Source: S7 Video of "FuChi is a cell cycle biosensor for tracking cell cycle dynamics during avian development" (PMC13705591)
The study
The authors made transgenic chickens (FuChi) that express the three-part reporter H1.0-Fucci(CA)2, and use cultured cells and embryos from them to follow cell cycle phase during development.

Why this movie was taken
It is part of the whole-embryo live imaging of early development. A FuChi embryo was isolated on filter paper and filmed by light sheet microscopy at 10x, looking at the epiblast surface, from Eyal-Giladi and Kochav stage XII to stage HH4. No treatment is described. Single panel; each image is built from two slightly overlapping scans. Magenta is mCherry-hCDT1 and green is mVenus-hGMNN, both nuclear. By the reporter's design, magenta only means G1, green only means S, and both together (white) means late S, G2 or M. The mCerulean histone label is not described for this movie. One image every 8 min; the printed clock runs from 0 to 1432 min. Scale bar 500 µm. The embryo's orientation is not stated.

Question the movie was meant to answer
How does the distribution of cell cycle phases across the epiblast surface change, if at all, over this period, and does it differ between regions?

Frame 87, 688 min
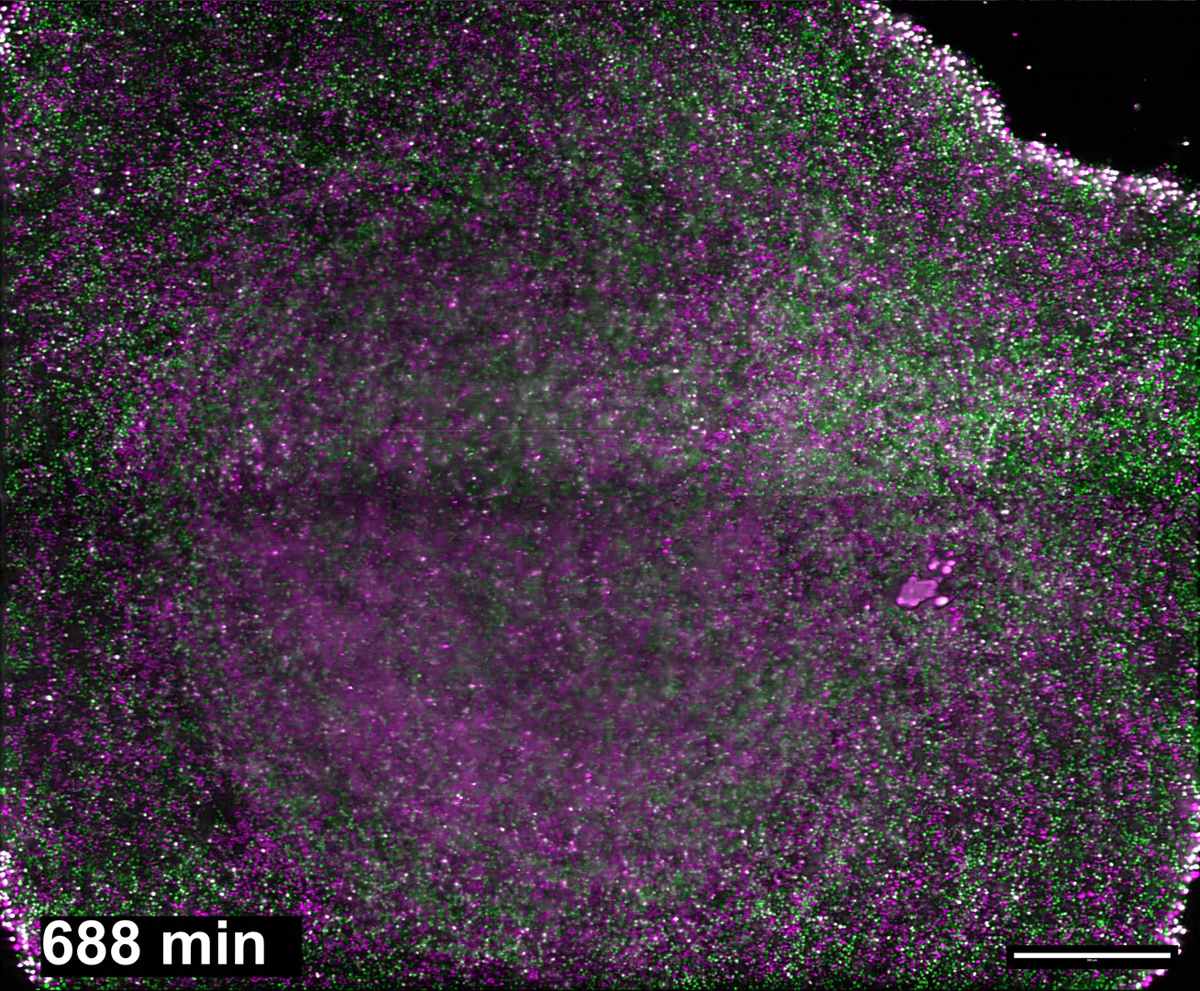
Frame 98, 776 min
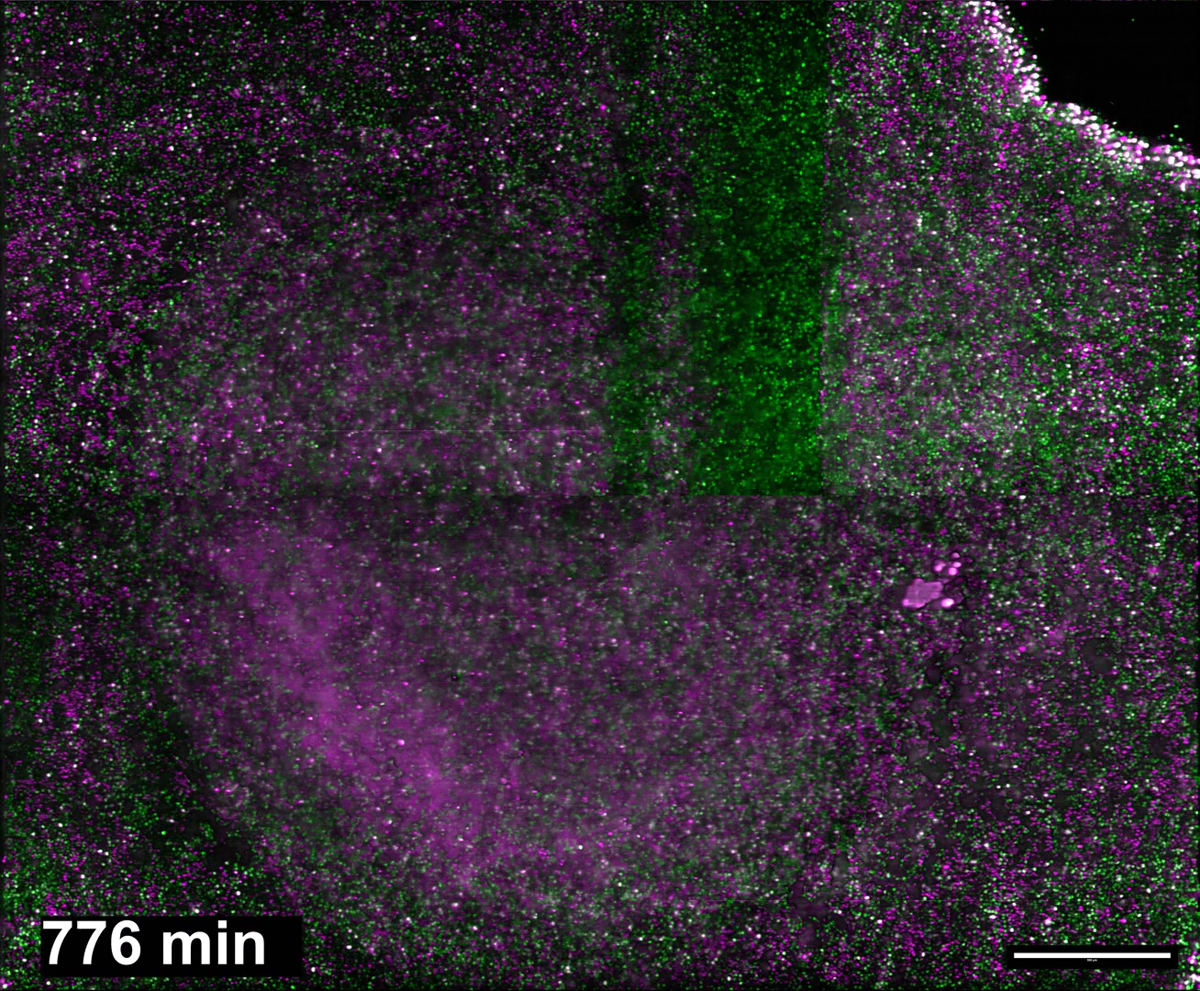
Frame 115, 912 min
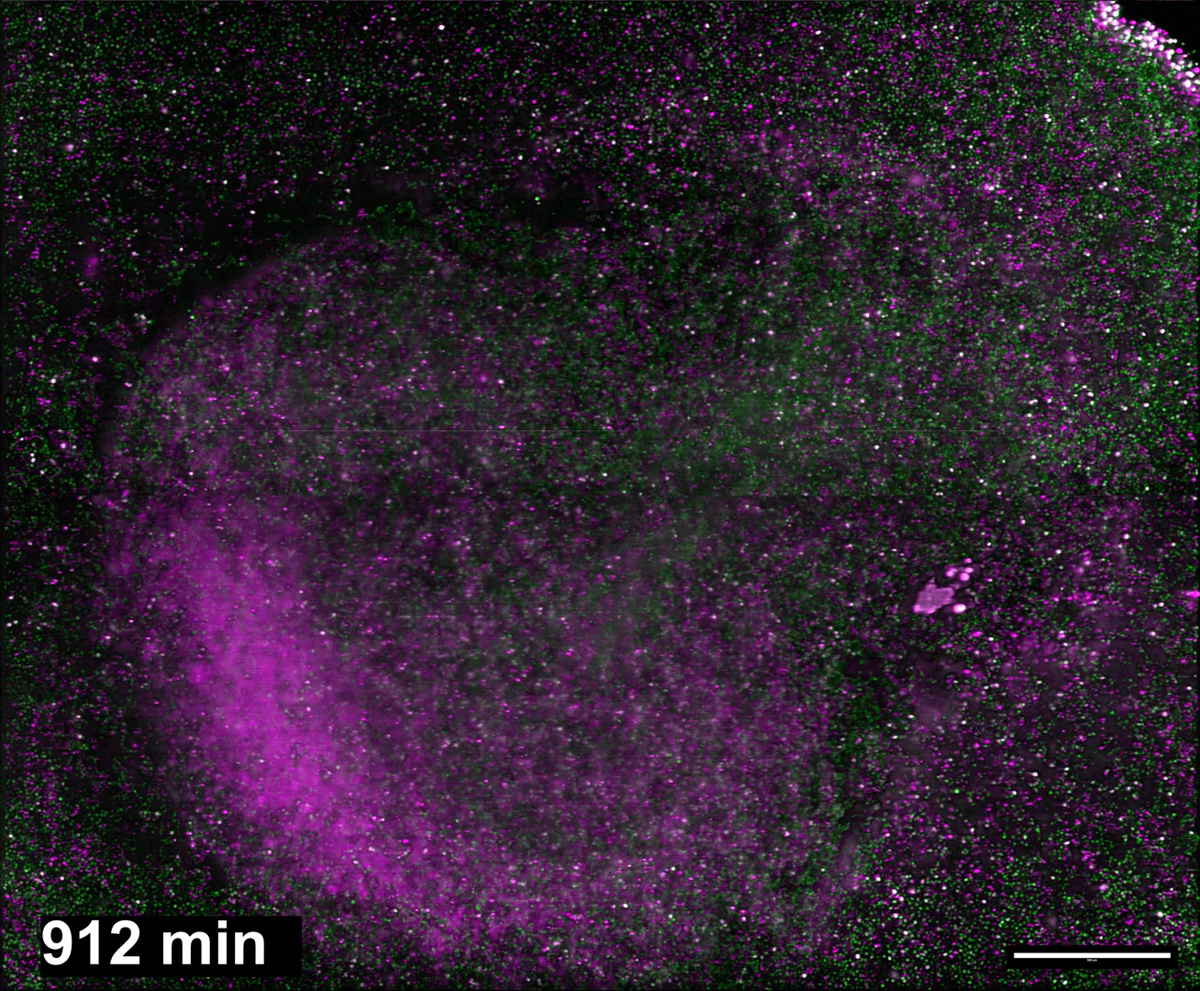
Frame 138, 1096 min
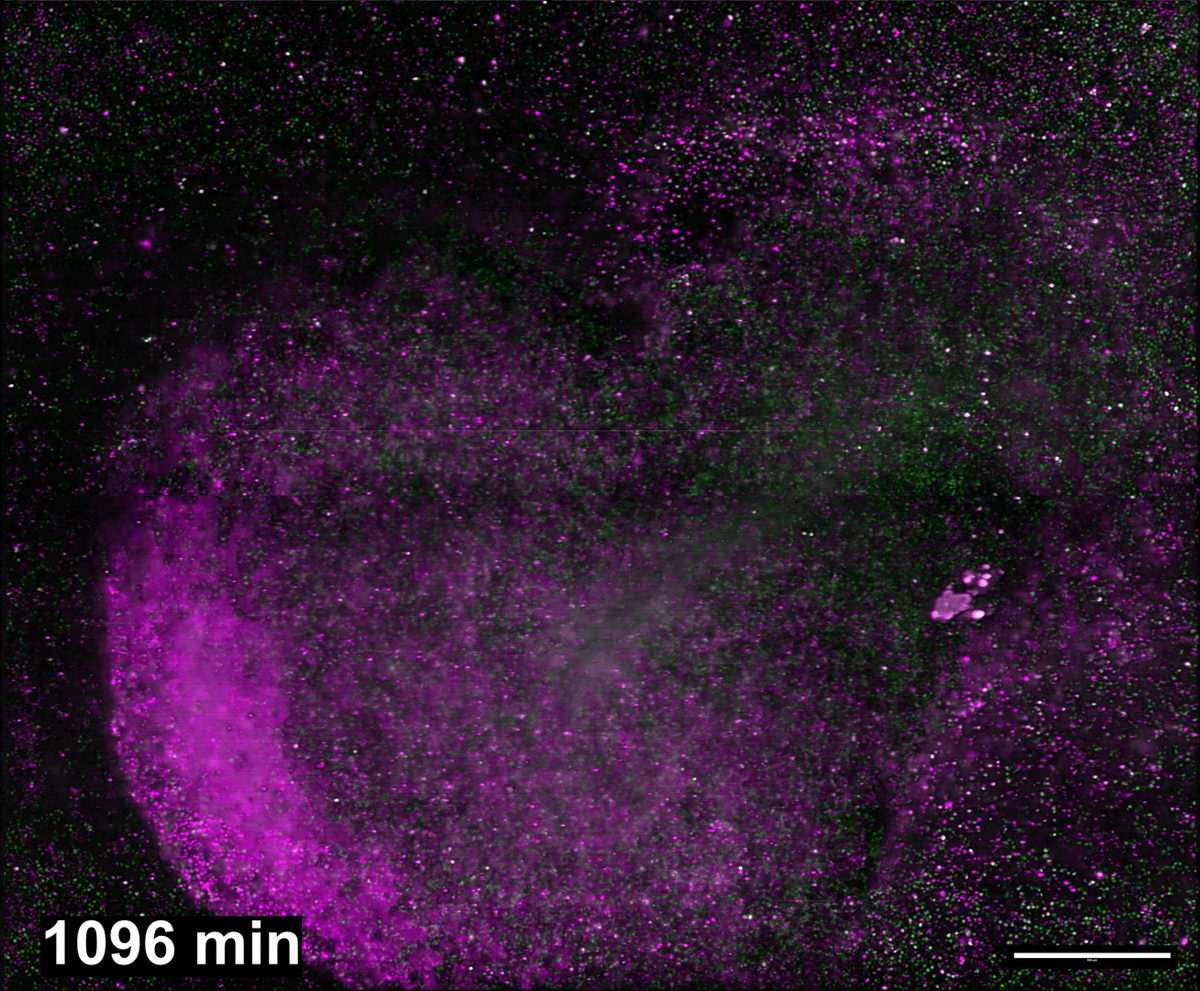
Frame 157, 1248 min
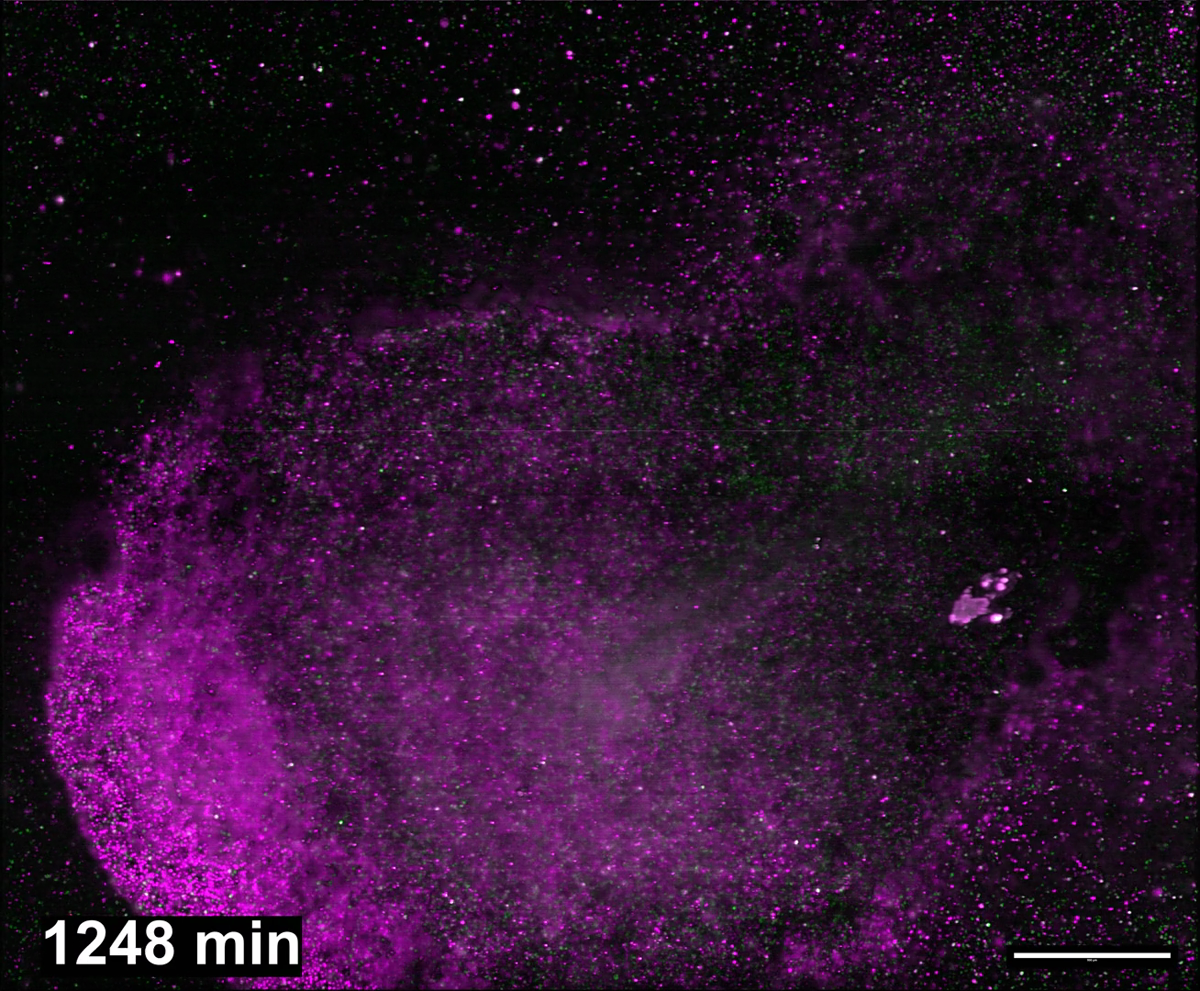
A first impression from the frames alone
A cohort held in G1 or quiescence condenses into an anterior crescent and moves as a body. Frames: a broad hCDT1-rich haze is visible by about 608 min, narrows to a crescent by about 776-816 min, travels outward to the anterior border, and from about 1056 min resolves into densely packed hCDT1-only nuclei, about 84% of those detected at the end. Sharp small nuclei of mixed phase lie over it and remain after it leaves. Inference: a separate deeper layer, perhaps displaced hypoblast, moves without re-entering S. Unexplained: the haze gathers well inside the area pellucida before reaching the border, so it does not simply pile up there, and the hypoblast-side movie reportedly lacks such a crescent at HH3. Known: hypoblast is displaced anteriorly into the germinal crescent region.

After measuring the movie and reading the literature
Deep G1-rich cells gather ahead of the streak
In one filmed chick embryo, a layer beneath the surface that is rich in a G1 marker gathers into a crescent ahead of the young primitive streak and moves towards the future head end; it may be the hypoblast known to make this journey, but its identity and any lasting hold in G1 are untested.

What is missing comes first. No layer marker, EdU, depth stack or single-nucleus tracking exists for this movie, and the one other informative film, S11 from the hypoblast side, shows no such crescent (0 of 1). Its 60 µm depth and torn lower layer make it an imperfect test, but it counts against.

Before and during streak formation the chick embryo has an upper sheet, the epiblast, and a lower layer, the hypoblast. Labelled hypoblast is known to be displaced forwards into a crescent (PMC1852305). In this epiblast-side movie, blurred hCDT1 signal gathers well inside the area pellucida at 704-752 min, brightens, and travels about 1 mm to the anterior border. It shifts relative to the surface: a surface patch over it at 816 min moves about 70 µm by 1248 min while the crescent middle moves about 590 µm, and its outer edge overtakes a patch that began ahead of it. That patch still moved about 400 µm, and local velocities are similar before about 870 and after about 1096 min, so sliding is limited to part of the journey.

The reporter difference holds within frames, with limits. Haze red/green rises from 2.3 to 6.3 between 752 and 1184 min, interior 1.7 to 2.0, but the region was chosen by redness. About 185 of 291 large crescent nuclei (two frames) are red-only, against 456 of 1471 large nuclei elsewhere; small nuclei elsewhere reach 40-45%, and 36% of the large crescent nuclei carry green. Before about 1056 min a census cannot separate crescent from overlying nuclei. The first reader's 84% at the end is not specific: every region reads 84-86% once green has faded. The scan seam cuts the crescent. 'Held in G1' is therefore untested: the usable window is about 7 h against a roughly 10 h cycle.

The source prints a relative. S6B Fig shows an anterior magenta arc at HH5 with G1 nuclei under the epiblast, labelled as streak egress. Here the crescent lies ahead of the streak: the ridge is convincing from about 824-920 min, and at about 880 min its tip is roughly 0.8 mm behind (by eye). One of four ridge positions shows weak contrast from 680 min, so 'before the streak' is not claimed. Streak egress is a poor source for the early crescent of this embryo; displaced hypoblast fits better, from timing and place only. Fig 7 could not be displayed, and two response files remain unopened.

The movement is known and deep anterior G1 cells are printed. What may be new is the G1-rich state while the crescent gathers, in one embryo; mouse visceral endoderm tends the other way (PMC6553843). Hypoblast markers with EdU on HH2-HH4 sections, and the existing depth stacks, would decide.

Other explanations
1. Optical or selection effects as the main cause (green lost with depth or fading, layer rising into focus, red-selected region): about 15%. For: green fades everywhere, late sharpening of the rim, seam step, circular selection. Against: same-frame interior haze stays near 1.6 and white nuclei are visible in the crescent.
2. Mixed lower layer (hypoblast with endoblast, germ wall, germ cells): about 15%. The rim detects 700-1000 nuclei per mm2, probably too many for germ cells alone (inference).
3. Streak-derived mesendoderm in G1, the paper's reading of a similar band at HH5 (S6B): about 10% for the early crescent because of the distance to the streak tip; a later contribution after about 1200 min is not excluded.
4. Epiblast itself: about 5%. Disfavoured by the patch and overtaking measurements, but not excluded, since the surface also moves and no section exists.

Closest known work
PMC13705591 (source, opened): deep G1 cells in an anterior arc at HH5, attributed to streak egress; same appearance, formation not followed.
PMC1852305 (opened at passages; nearest for the movement): labelled chick hypoblast is displaced posterior to anterior into a crescent; same route and shape, no cell cycle data in the passages read.
PMC6553843 (opened at passages): mouse Fucci, visceral endoderm divisions accompany AVE migration and G1 cells are rarely detected; related tissue, opposite tendency.
PMC6447691 (abstract only): germ cells move to the germinal crescent.
Left as new: only the G1-rich reporter state of a deep anterior crescent while it gathers ahead of the streak, in one embryo.

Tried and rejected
Single-patch fine/coarse correlation did not separate the layers cleanly. Backward flow to 488 min mixes layers; no origin claimed. Raw peak census in the crescent at 816-912 min gives 42-48% red-only, close to the 37-39% outside and 34-48% interior: overlying surface nuclei dominate, so phase before about 1056 min rests on haze alone. At 1096 min small crescent nuclei were more often red-only (69%, n = 29) than large ones (53%, n = 120), so size does not cleanly mark the layer. S11 came out against repetition. Nine searches found no report of a G1 hypoblast in chick; older mitotic-index work may lie outside the searchable set.

